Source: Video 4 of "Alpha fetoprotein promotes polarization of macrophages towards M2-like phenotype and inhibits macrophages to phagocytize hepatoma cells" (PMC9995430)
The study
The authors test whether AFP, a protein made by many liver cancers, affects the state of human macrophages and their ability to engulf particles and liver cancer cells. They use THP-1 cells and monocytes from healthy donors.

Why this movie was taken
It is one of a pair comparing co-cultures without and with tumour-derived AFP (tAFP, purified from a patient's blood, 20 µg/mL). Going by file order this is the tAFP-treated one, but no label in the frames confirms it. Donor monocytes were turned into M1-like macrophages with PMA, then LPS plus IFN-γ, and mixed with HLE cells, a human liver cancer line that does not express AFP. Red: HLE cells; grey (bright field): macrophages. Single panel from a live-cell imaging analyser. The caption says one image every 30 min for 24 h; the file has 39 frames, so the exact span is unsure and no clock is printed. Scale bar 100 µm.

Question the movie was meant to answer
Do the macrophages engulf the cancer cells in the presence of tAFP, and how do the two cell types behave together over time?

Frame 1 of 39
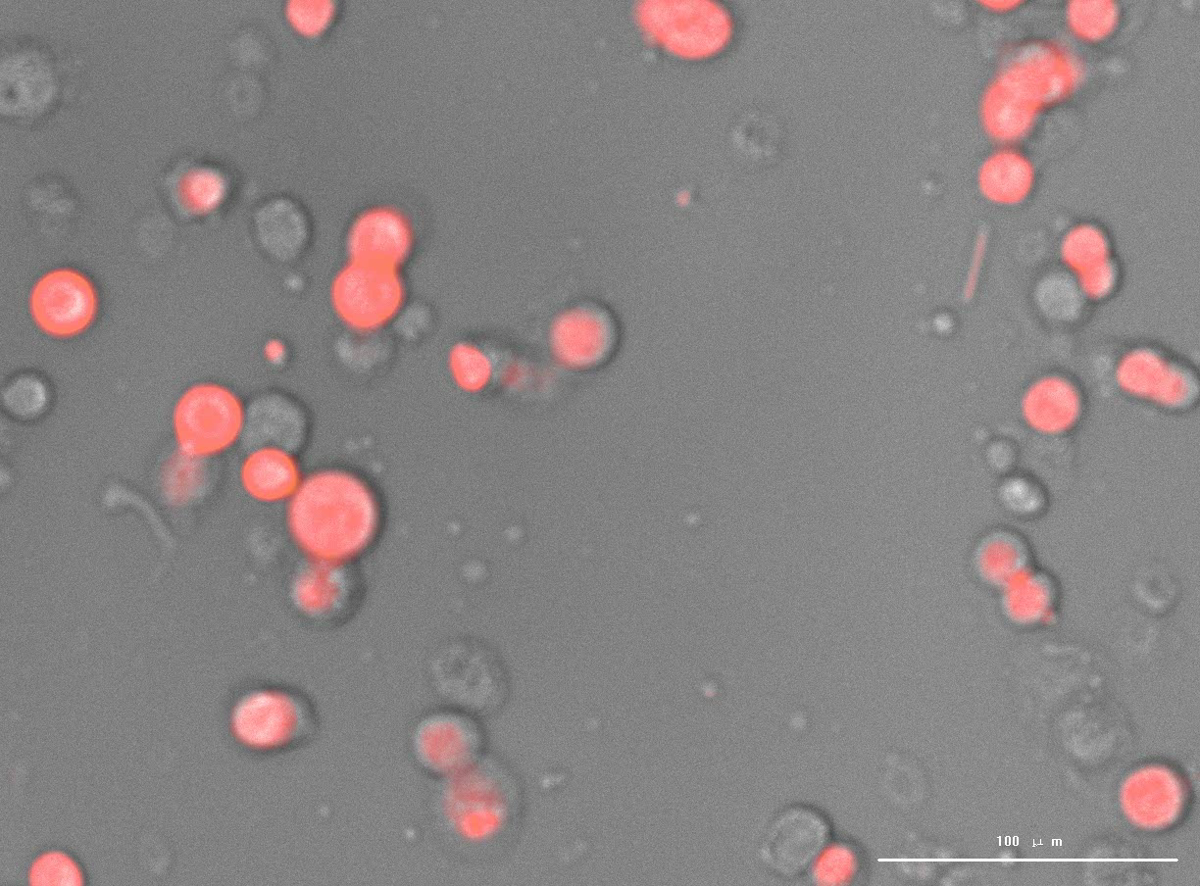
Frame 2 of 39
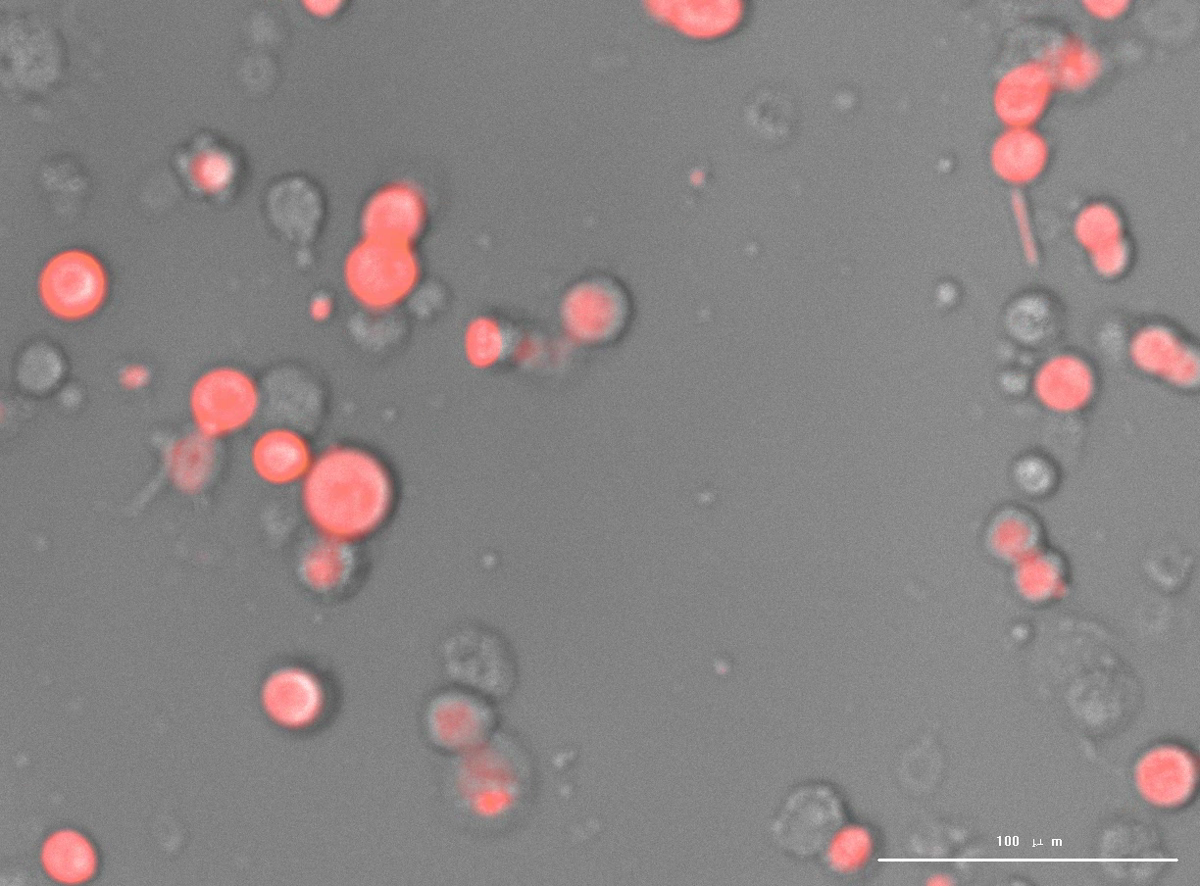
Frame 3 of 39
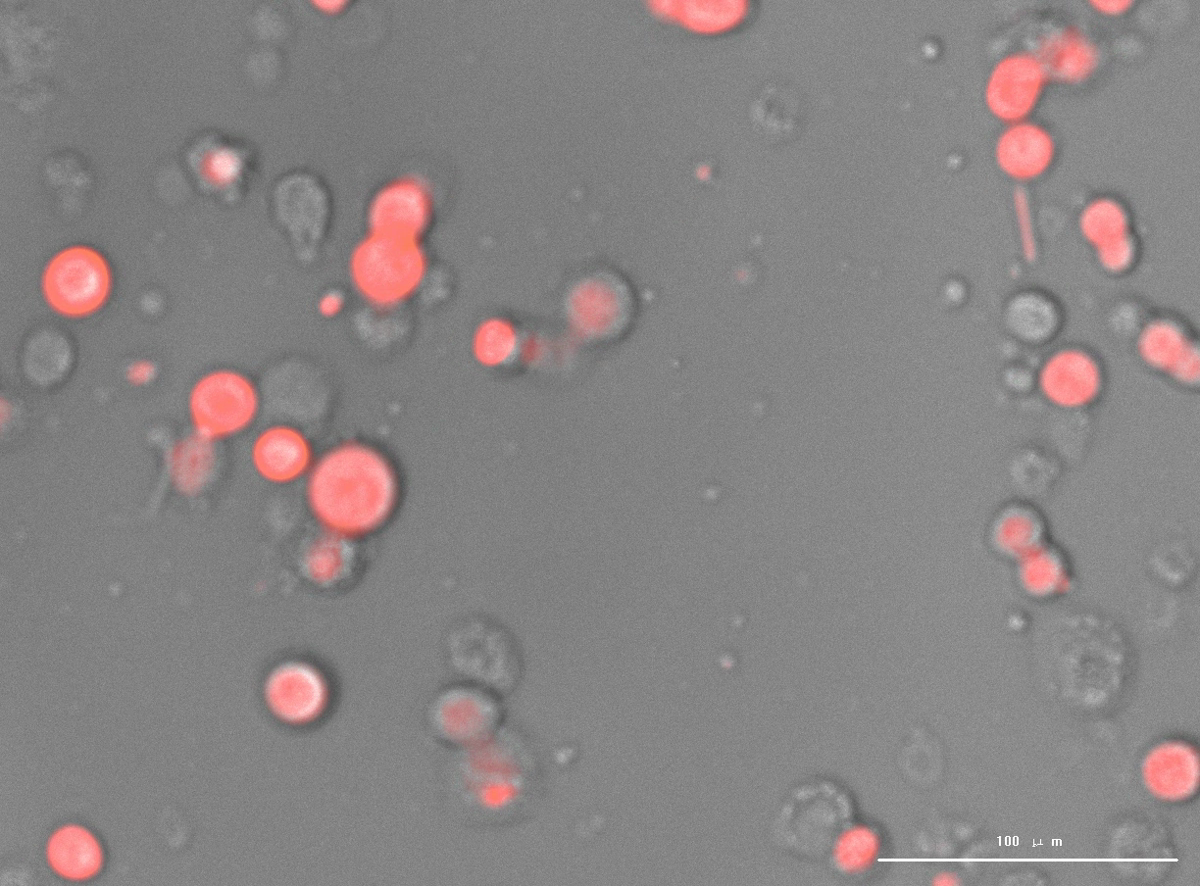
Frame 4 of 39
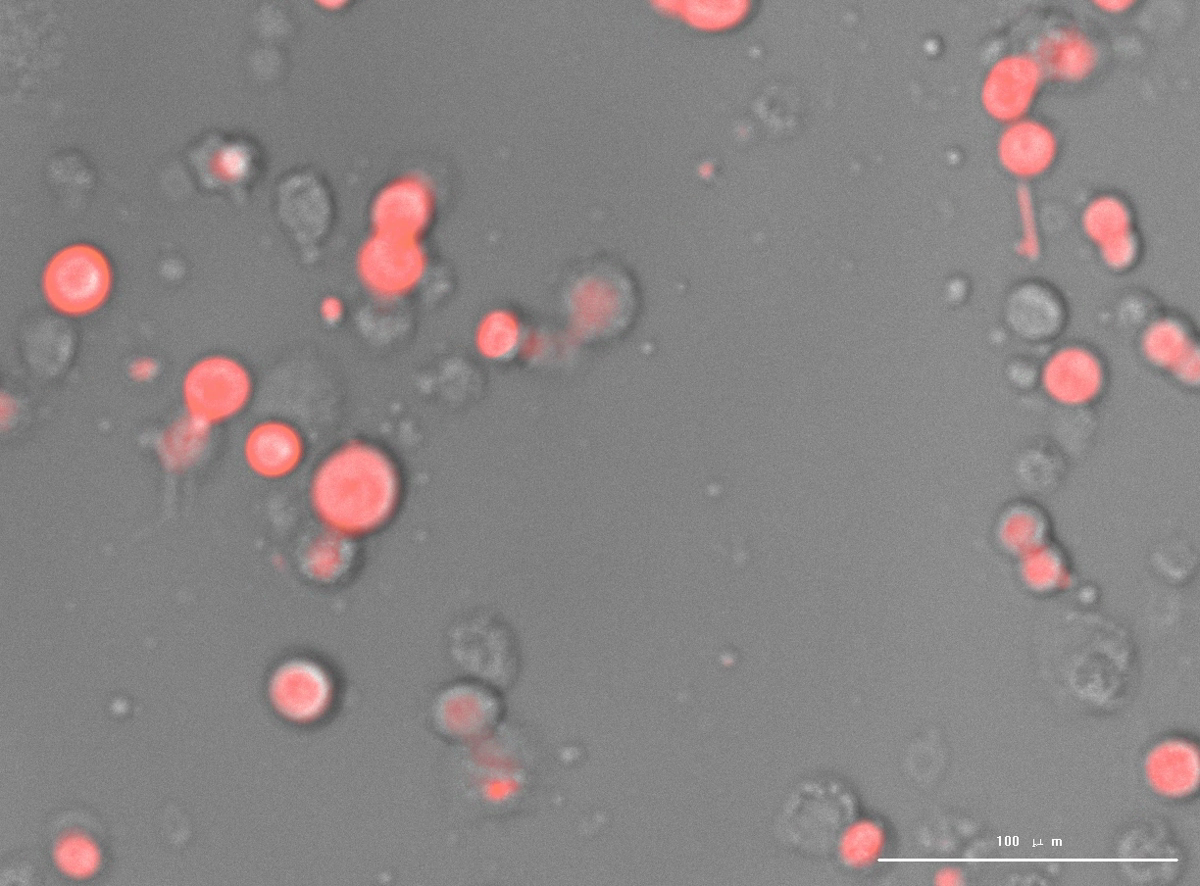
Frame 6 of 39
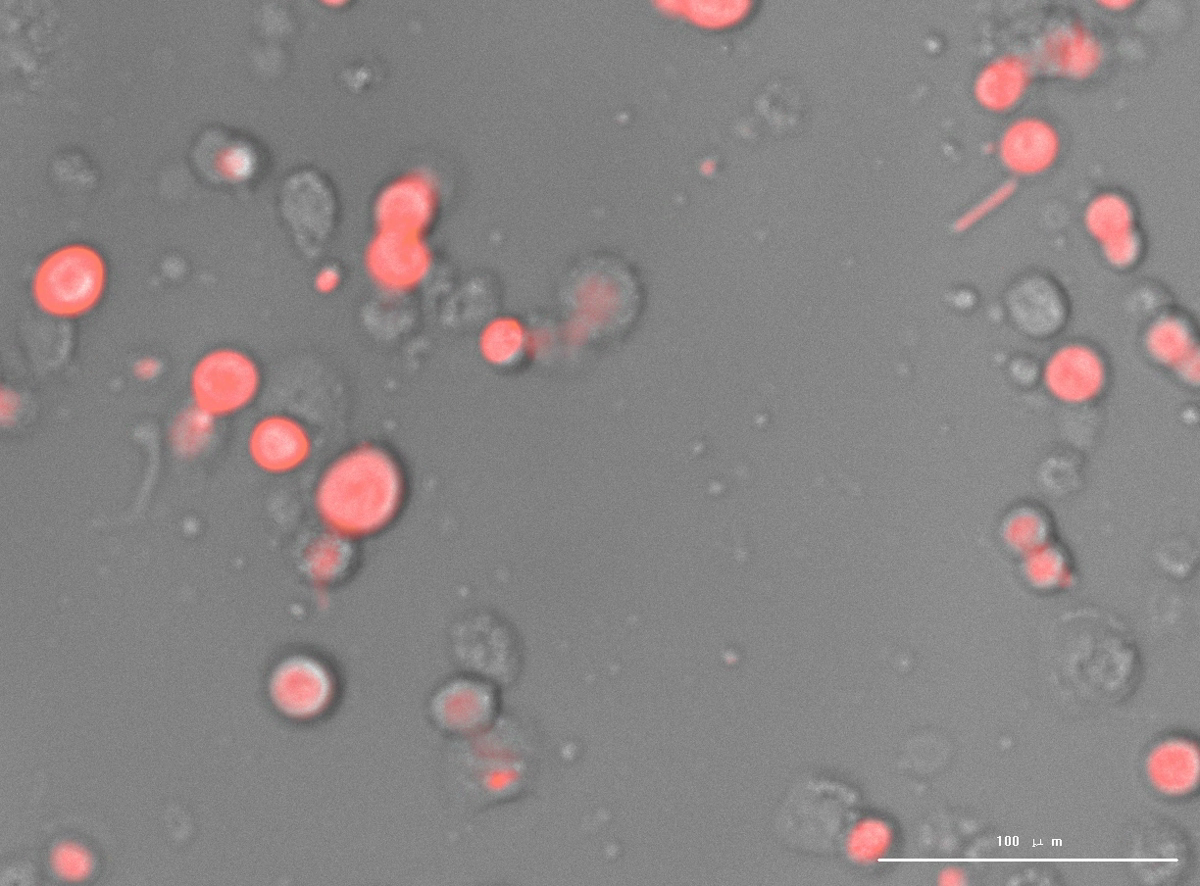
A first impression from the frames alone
Two kinetic classes of label loss: slow fading of intact-looking round cells and one-interval loss in others. Seen: the lower-left cell keeps a round, refractile outline while its label shrinks to a small central trace, with no visible macrophage against it. Other cells lose most label within one frame interval (for example frames 7-8, 11-12 and 16-17). Inference: abrupt loss fits rupture, while slow loss in a round cell fits a small persistent leak, dye export, or label degradation. A loss-of-fluorescence engulfment or killing score would merge these processes. Note that slow fading is present from the start, before much macrophage activity.

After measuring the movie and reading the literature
Cancer cells fade slowly or lose dye suddenly
In this co-culture one isolated dye-labelled liver cancer cell fades smoothly over hours while keeping its round outline, six others lose about a third or more of their displayed dye between two consecutive frames, and one of those six fades slowly first, so a fall in red signal does not by itself show that a cell was eaten or killed.

The cause cannot be tested here: there is no cancer-cell-only well, no viability dye and no usable bleaching standard. What can be seen is how red signal falls in 24 tracked cells.

The first reader's example holds. An isolated round cell fades smoothly, from 76 at frame 2 to 38 at frame 10, 15 at frame 20 and 5 at frame 39, with a half-time near eight frames. Its outline stays refractile (halo 27 to 24) and no macrophage lies against it. Six other cells, checked by eye, lose 34-70% in one interval while the median cell changes by at most about 4%.

Two clean classes do not hold. Sixteen of 24 cells lost more than half their displayed signal, and only this one did so without a step above 20%. The reader's comparison cells at upper left, centre and lower centre all step early. Across 674 intervals, 14 lost over 30% and 14 more lost 15-30%, with no gap. One cell shows both behaviours: cell 28 fades with a half-time of 19 frames, then breaks up and drops 44% at frames 25-26; its partner is a probable second case. Remnants of three ruptured cells also fade slowly.

The simplest account is familiar. The Methods name CFSE, which is known to decline slowly by catabolism (PMC1950697), and loss of a retained dye is a standard sign of membrane failure (PMC4820656). Four of six abrupt cells lose their halo, but two do not, and one cell that keeps its dye also loses halo, so rupture is inferred. The isolated cell never spreads, so a small leak in a dying cell remains at about 30%. The display is floored and clipped, so rates and shrinkage are only apparent.

Outside this movie, slow fading was followed in one Video 2 cell of another line and sudden loss in one Video 3 cell; neither is a control.

The paper describes gradual phagocytosis and lysis and cites this movie for inhibition by tAFP; Figure 7D shows stills only. The lesson, that falling red is not by itself engulfment, is sound but already known. HLE alone, with and without tAFP, with an impermeant dye, would settle the cause.

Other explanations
1. Small persistent leak in a dying cell: about 30% for the isolated cell. For: no spreading, central remnant. Against: halo stays at 24-27, and it fades faster (8 frames) than 3 ruptured remnants (18-22). 2. Display floor and clipping creating much of the two-class look: about 15%. For: floor and clipping are measured, clipping can hide slow loss in bright cells before a visible drop, and the floor makes red appear to shrink. Against: 6 one-interval drops came with visible change in the cell or its surround. 3. Bleaching alone: about 7%. Against: displayed half-times differ from 8 to over 50 frames under the same light, and cell 18 did not fall (104 to 113). But the bright cells in this comparison are clipped, so this control is weak. Bleaching may contribute. 4. Engulfed material being digested: about 5% for the isolated cell (red fills its outline at frames 2-3), about 30% for the upper-left cell, whose red sphere lies in a larger blebbing outline. 5. Shrinkage or movement instead of dye loss: likely for cell 4 at 6-7, possible for others not viewed. 6. Focus or lamp jump: rejected, median change at most about 4%.

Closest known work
Nearest opened: PMC4820656, NK killing in microwells, scores target death by loss of calcein, says staining is uniform while the membrane is intact and that the dye leaks out slowly; same two processes, different dye and cells, no co-culture with macrophages. PMC1950697 (opened): CFSE intensity declines slowly by catabolism; same slow process, by flow cytometry in lymphocytes. PMC8624610 (opened): CFSE-based killing assay with HepG2 cells and discussion of spontaneous release for chromium; no single-cell time courses. PMC3442097 (abstract only): loss of CFSE with retained PKH26, assumed to mark NK killing, re-examined for monocytes. Left as new: only the example itself, including 1 cell showing slow fade then break-up in this HLE and macrophage movie; no new principle.

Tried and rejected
All slow faders ruptured before frame 1: rejected for cell 28, which breaks up later; less likely but open for the isolated cell. Halo loss as a marker of rupture: only partly useful (4 of 6, and lost in cell 23 without dye loss). Rod as bleaching standard: found only in frames 2-6, unusable. Affine test from frame 4: invalid through clipping, repeated from frame 10. Automatic tracking in Videos 1-3: correlations down to below 0.2, so counts from it are not used. First crop missed the target cell. An earlier draft said 18 intervals lost over 30% and that the isolated cell had no step above 11%; the correct figures are 14, and 11% for its largest absolute step (no step over 20% while above background limits).

